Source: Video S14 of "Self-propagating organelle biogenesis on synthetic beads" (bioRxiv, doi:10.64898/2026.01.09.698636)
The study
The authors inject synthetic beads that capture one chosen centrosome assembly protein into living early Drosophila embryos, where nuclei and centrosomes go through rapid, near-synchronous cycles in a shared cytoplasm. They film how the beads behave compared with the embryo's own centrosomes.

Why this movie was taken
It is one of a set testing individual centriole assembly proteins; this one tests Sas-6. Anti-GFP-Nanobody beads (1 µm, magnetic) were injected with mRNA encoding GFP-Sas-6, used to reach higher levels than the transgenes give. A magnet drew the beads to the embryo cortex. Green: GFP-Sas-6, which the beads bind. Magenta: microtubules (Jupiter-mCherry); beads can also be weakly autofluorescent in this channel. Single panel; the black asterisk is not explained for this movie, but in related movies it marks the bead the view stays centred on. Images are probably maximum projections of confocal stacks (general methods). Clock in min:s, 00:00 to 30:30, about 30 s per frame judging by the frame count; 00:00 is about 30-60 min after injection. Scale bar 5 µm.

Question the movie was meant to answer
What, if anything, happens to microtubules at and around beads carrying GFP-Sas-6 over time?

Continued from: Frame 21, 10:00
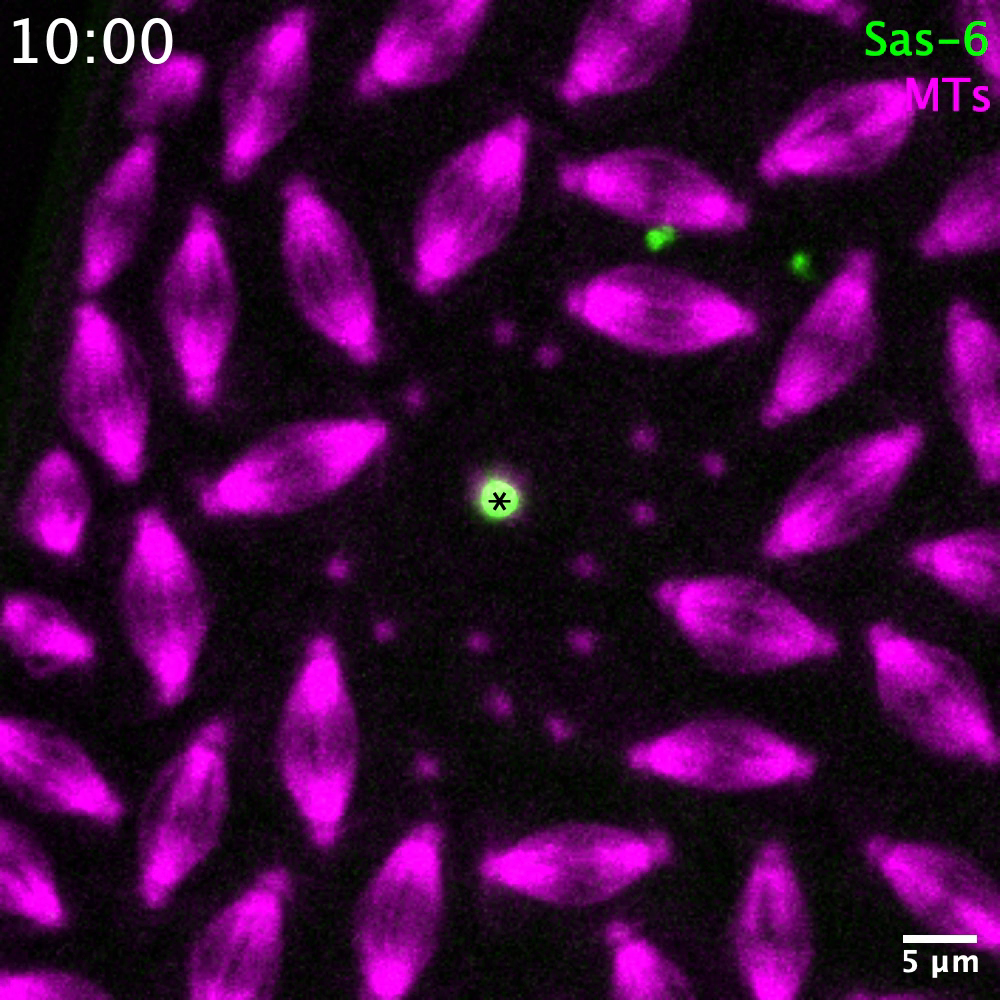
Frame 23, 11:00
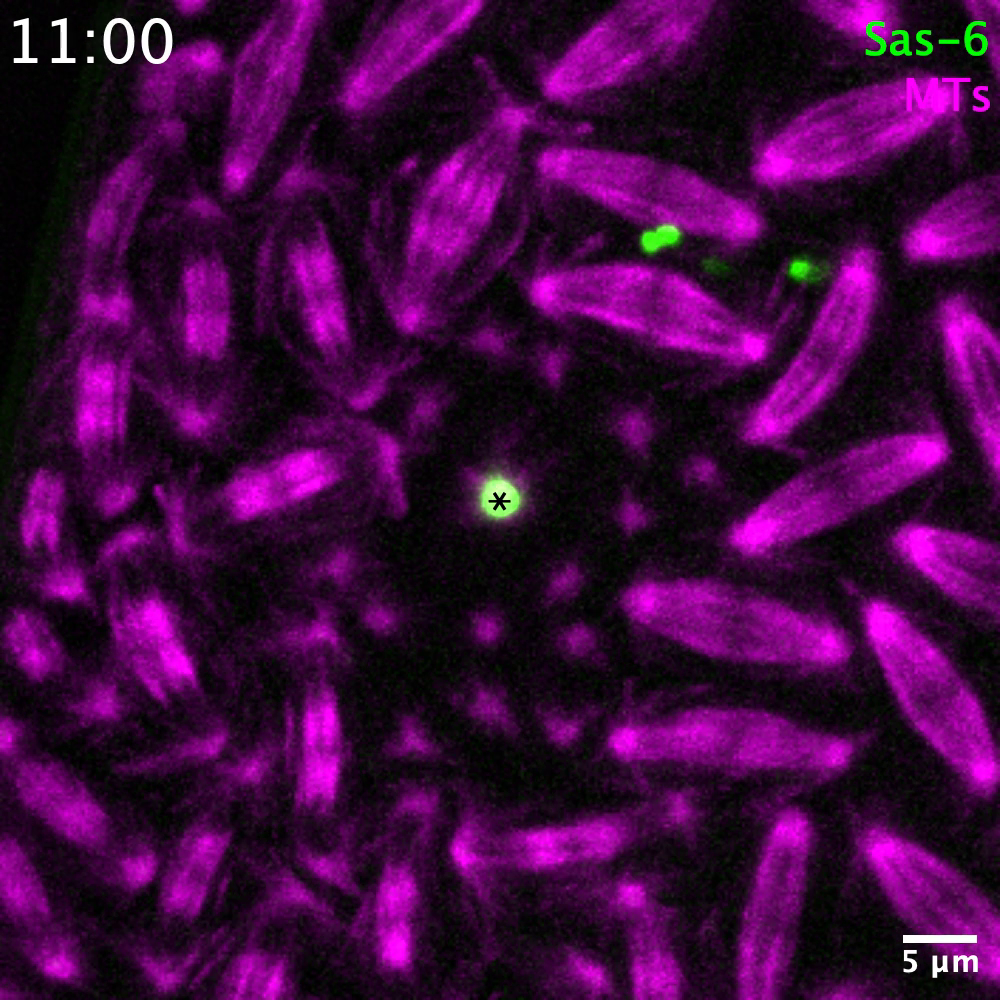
The embryo's nuclei leave metaphase in a wave from the left. By 10:30 the left spindles have lengthened and show parallel bundles. By 11:00 many have lost their pole-to-pole outline, leaving short midzone bundles between detached asters with long astral microtubules, which is late anaphase or telophase. Spindles right of the marked bead are still elongating (roughly 12.5 to 15-16 µm), an earlier anaphase stage. The left also led mitotic entry, so cyclin destruction and falling Cdk1 activity probably spread from there.

The free centrosomes respond too, becoming broader, fuzzier foci, some with short rays, while remaining single. Mitotic exit therefore probably promotes astral growth through the shared cytoplasm, without a spindle.

The marked bead responds at the same time: a faint haze begins to widen beyond its halo by 11:00, with no rays yet. Its recovery therefore starts in step with the free centrosomes rather than behind them. The chain remnant shows two touching lobes, so it is probably two beads. It and the second bead stay bare, despite astral strands near the second.

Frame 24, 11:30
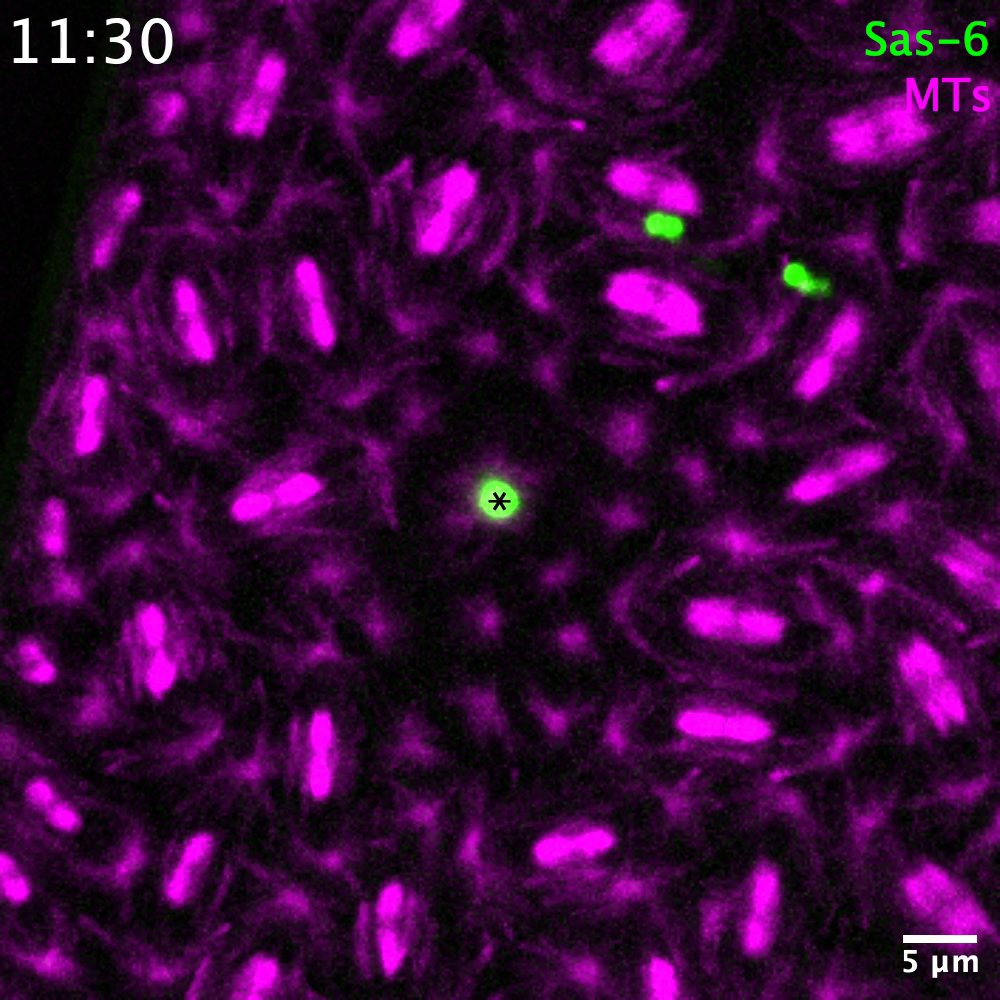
The right-hand nuclei complete late anaphase within 30 s, nearly catching up with the left. Their 15-16 µm spindles lose the microtubules between poles and midzone, leaving bright bundles about 6-7 µm long. Curved astral microtubules now arc around dark gaps at the bundle ends, where daughter nuclei are probably re-forming. Falling Cdk1 activity probably lets midzone crosslinkers and motors bundle the overlapping microtubules. Left bundles are thinner, and many are pinched or dimmer at mid-length, perhaps where dense overlap excludes Jupiter, so the left still leads.

The free centrosomes persist as hazy foci, several broader but none clearly doubled or linked by a midzone, as expected without spindles.

The marked bead keeps building its haze: about 2.5-3 µm out Jupiter is now roughly twice its late-mitotic level, though still without clear rays. No centrosome lies close enough to supply it, the nearest being about 6 µm away. The two-bead chain remnant stays bare beside a midzone bundle. The second bead, now clearly elongated and probably also more than one bead, has only a tiny Jupiter spot at its edge and nearby astral strands, not an aster.

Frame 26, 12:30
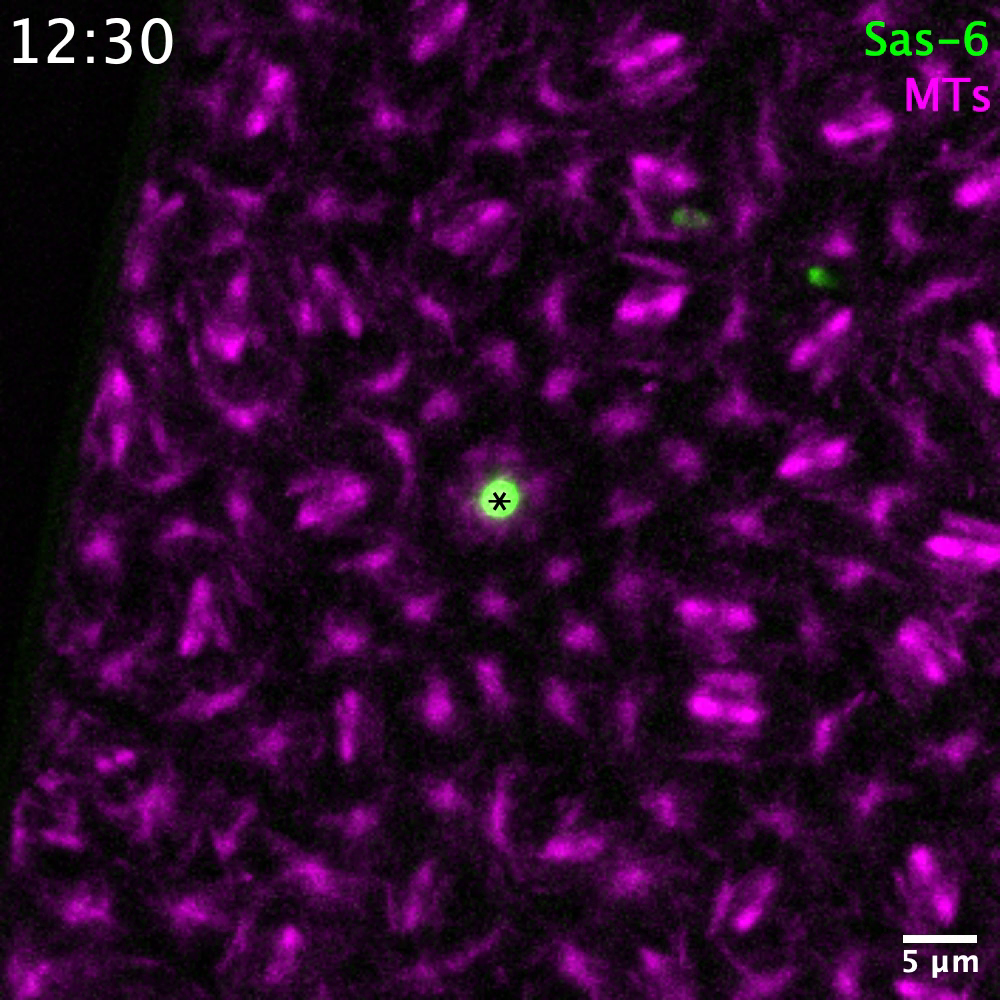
The embryo finishes telophase and dismantles its central spindles, again from the left. The left midzones dim by 12:00 and are mostly faint or splayed remnants by 12:30, while several on the right persist as shorter, bright bundles about 4-5 µm long. Loss of midzone crosslinking probably lets these bundles fray and depolymerise. Long astral arcs recede as native centrosomes become compact foci; some look elongated, perhaps pairs starting to separate.

The free centrosomes around the marked bead also brighten and sharpen, several elongating, so the shared cytoplasm drives their recovery without a spindle. The spindle-free zone narrows as the left cytoplasm moves about 2-3.5 µm toward the bead and the right moves less, probably reflecting cortical or cytoplasmic flow at mitotic exit.

The marked bead forms a microtubule array of its own. A patchy cloud with short spikes surrounds it to roughly 3-4 µm by 12:00-12:30, several times brighter than the cytoplasm between it and its neighbours, which lie about 6 µm away. The bead is thus organising microtubules in step with the centrosomes. The chain remnant and second bead fade, probably leaving focus, and still lack asters.

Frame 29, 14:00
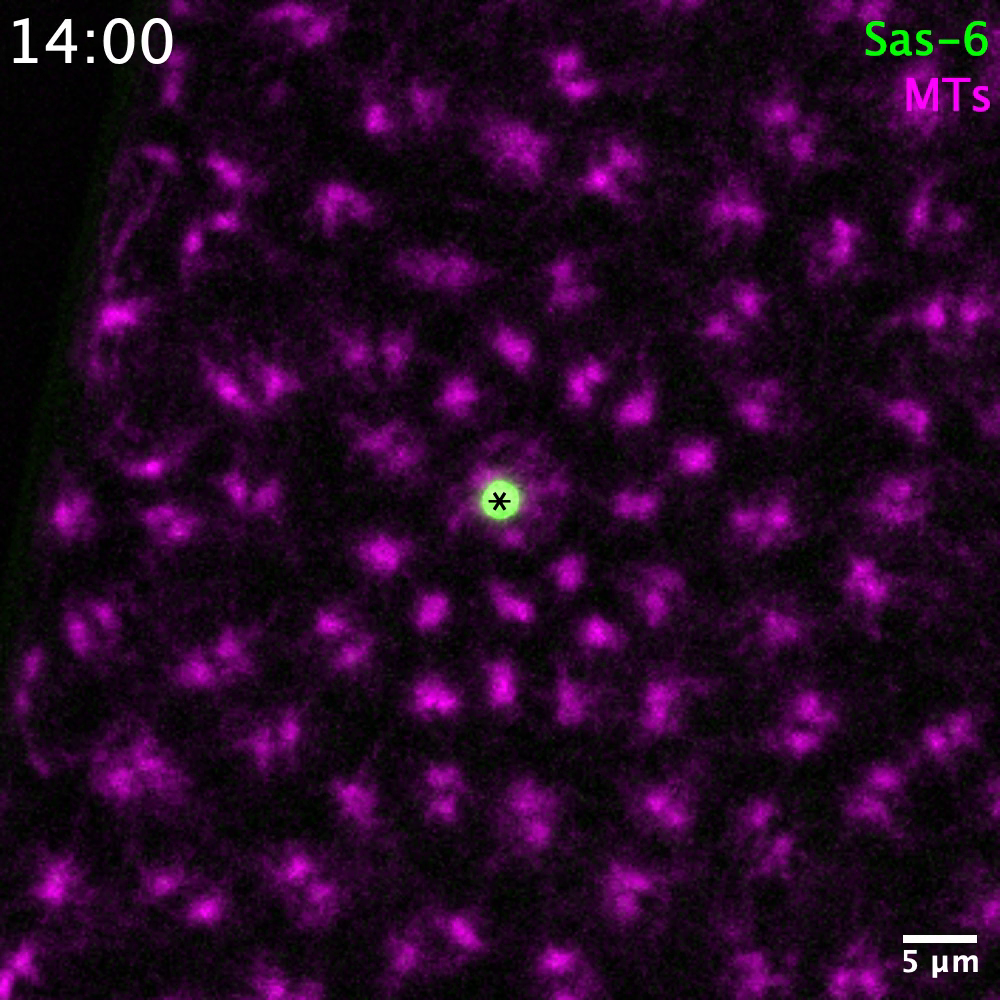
The embryo enters the next interphase. The last central spindles, on the right, splay into dim, frayed bundles by 13:00 and are gone by 13:30, so the left's lead has nearly closed. By 14:00 most native centrosomes have resolved into two foci about 2.5-3.5 µm apart. Probably the two centrioles that each spindle pole inherited have disengaged, and motors are moving their asters apart around the re-forming nuclei.

The free centrosomes around the marked bead brighten and become compact, and several turn elongated or two-lobed. Their lobes are only about 1-1.5 µm apart, so their cycle continues without a spindle while separation lags, perhaps because no nuclear surface guides it.

The marked bead's array grows to about 4 µm, with short spikes and clumps around much of its circumference, so the bead remains an active organiser, though more diffuse than a centrosome. From 13:30 one clump on its lower side becomes a compact focus, about 2.6-2.8 µm from the bead's centre. No focus approached from outside, so it probably arose at or very near the bead. The other beads have left the imaged volume or field.

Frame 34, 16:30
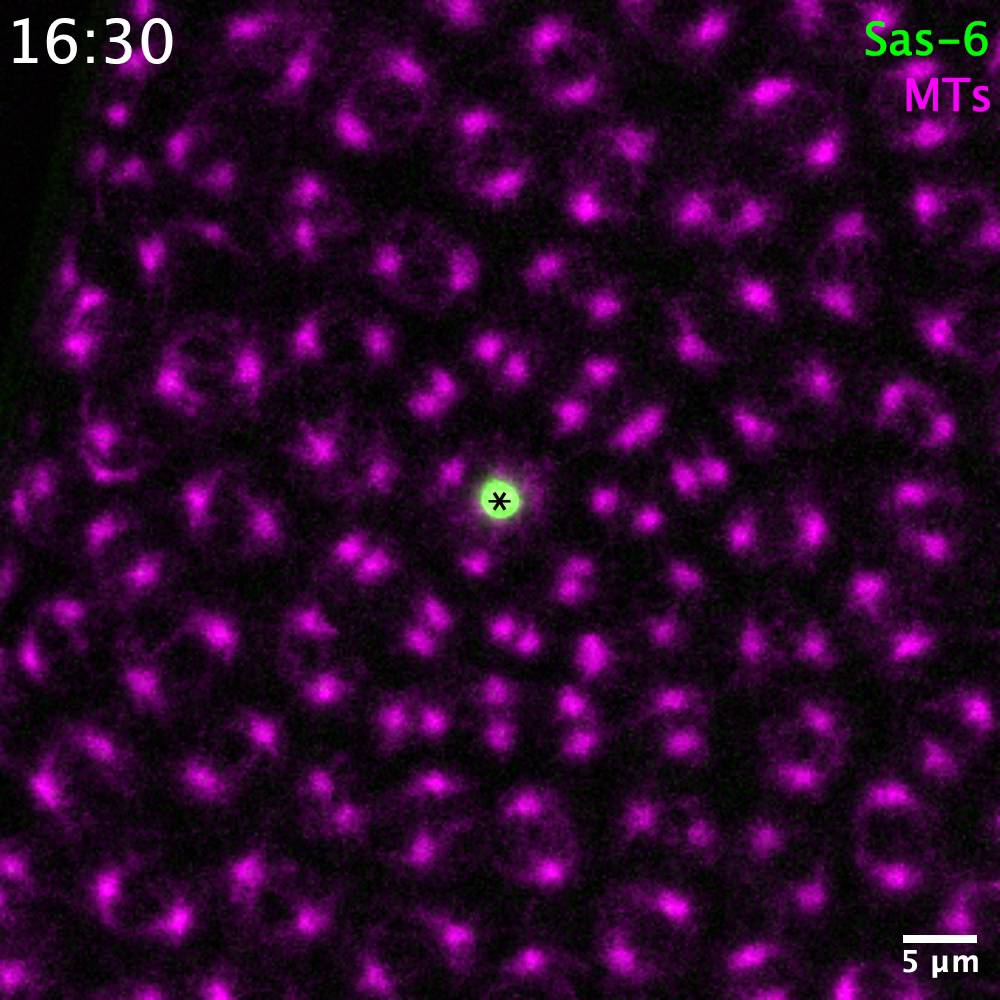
The embryo settles into interphase. Native centrosome pairs separate from about 3 to 5-6 µm around round, microtubule-rimmed spaces, probably growing nuclei, and their asters become compact foci.

The 14 free centrosomes around the marked bead follow later: most resolve into two foci about 1.5-3.5 µm apart by 16:30, while a few remain merely elongated. The cytoplasmic cycle therefore seems able to drive separation without a spindle or obvious nucleus. Separation stays shorter than in native pairs, consistent with no nuclear surface to guide it.

The marked bead probably releases two centrosome-like particles. Its lower focus moves out from about 2.8 to 4.8 µm, brightening as it leaves the cloud. A second focus condenses from a dense patch on the bead's upper left, becoming distinct about 3 µm away by 15:30 and reaching about 3.8 µm. Both start inside the bead's own microtubule array, where no centrosome was visible through mitosis, so stray embryonic centrosomes are less likely, though one rising from below cannot be excluded. Neither carries visible GFP-Sas-6. The bead keeps its array to 16:00, then the array begins to shrink.

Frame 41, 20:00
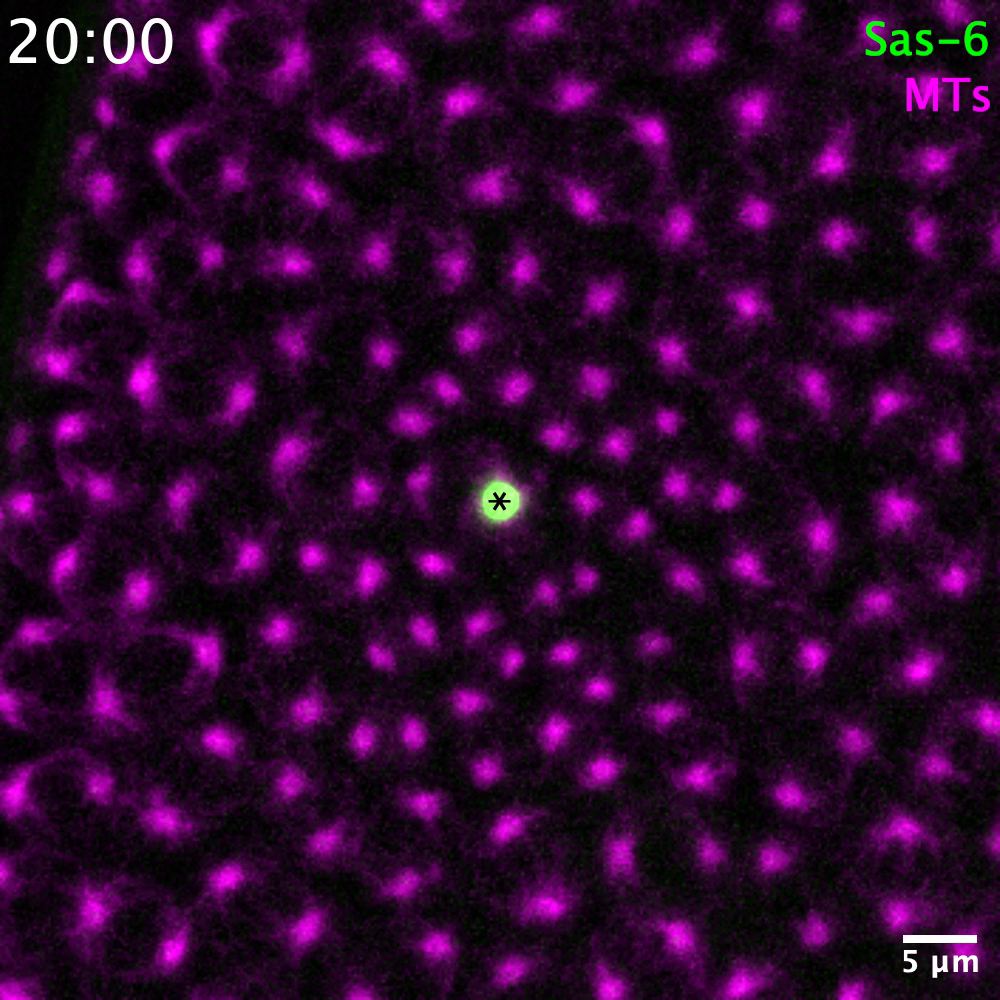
The embryo remains in interphase, and its centrosome pairs keep moving apart. Native pairs widen to roughly 6-7.5 µm as the dark spaces between them, probably nuclei, enlarge. No spindles have formed.

The free centrosomes around the marked bead also finish resolving: the few merely elongated at 16:30 become two distinct foci, and pairs spread from about 1.5-3.5 to 3-4.5 µm. This separation is gradual, and neighbouring asters become so evenly spaced that partners are hard to tell apart. Mutual repulsion of their microtubules, probably motor-driven, could explain that without nuclei.

The two foci that emerged beside the bead drift outward to about 5.5 and 6 µm, ending on the same side. Unlike the older free centrosomes, neither splits. Because they condensed on opposite sides of the bead at different times, two separate births fit better than one pair coming apart, and newly made particles may not yet be able to duplicate. No new compact focus replaces them. The bead's array shrinks to a tight halo with a faint patch at one edge; since the foci have already left, the bead itself is organising fewer microtubules.

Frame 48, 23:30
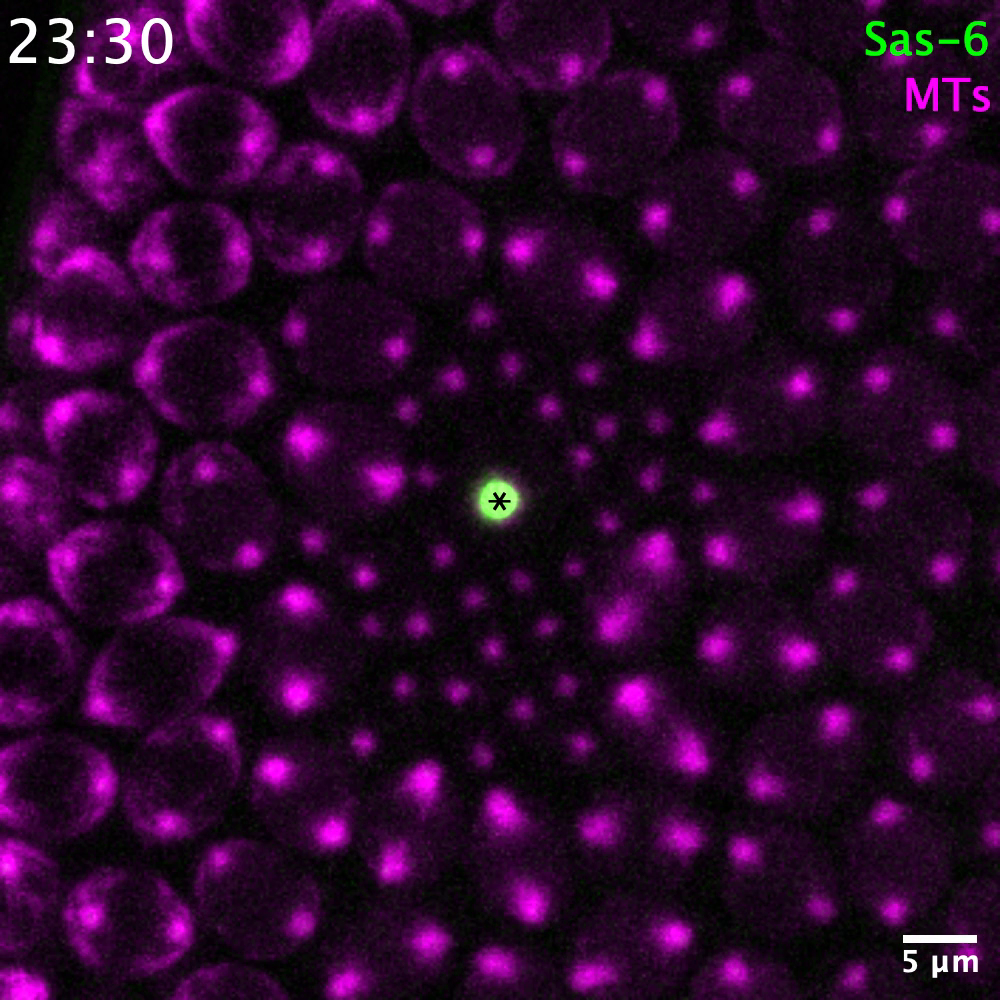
The embryo re-enters mitosis. Through 22:00-22:30 the interphase asters shrink to small foci and the nuclei stand out as discs about 8-9 µm wide. Jupiter then faintly fills many of them, probably as their envelopes become permeable. From 23:00 flanking centrosomes brighten, first just beside the spindle-free zone, then around much of it by 23:30, with haze building between some poles. Left-edge nuclei still have strong microtubule rims and dark interiors, so they now lag, reversing the previous cycle's order. Cdk1 activation may have begun near the zone, where fewer nuclei share the cytoplasm.

The free centrosomes only shrink and dim, again showing that mitotic strengthening needs a nucleus nearby. They now number about 30 single foci: splitting of the earlier 14 gives 28, and the two that emerged beside the bead, still single about 5-5.5 µm from it, make up the rest. They have thus multiplied through a cycle without spindles, and the count fits a small addition from the bead.

The marked bead loses its array between about 21:00 and 23:30, keeping only a tight halo without an aster.

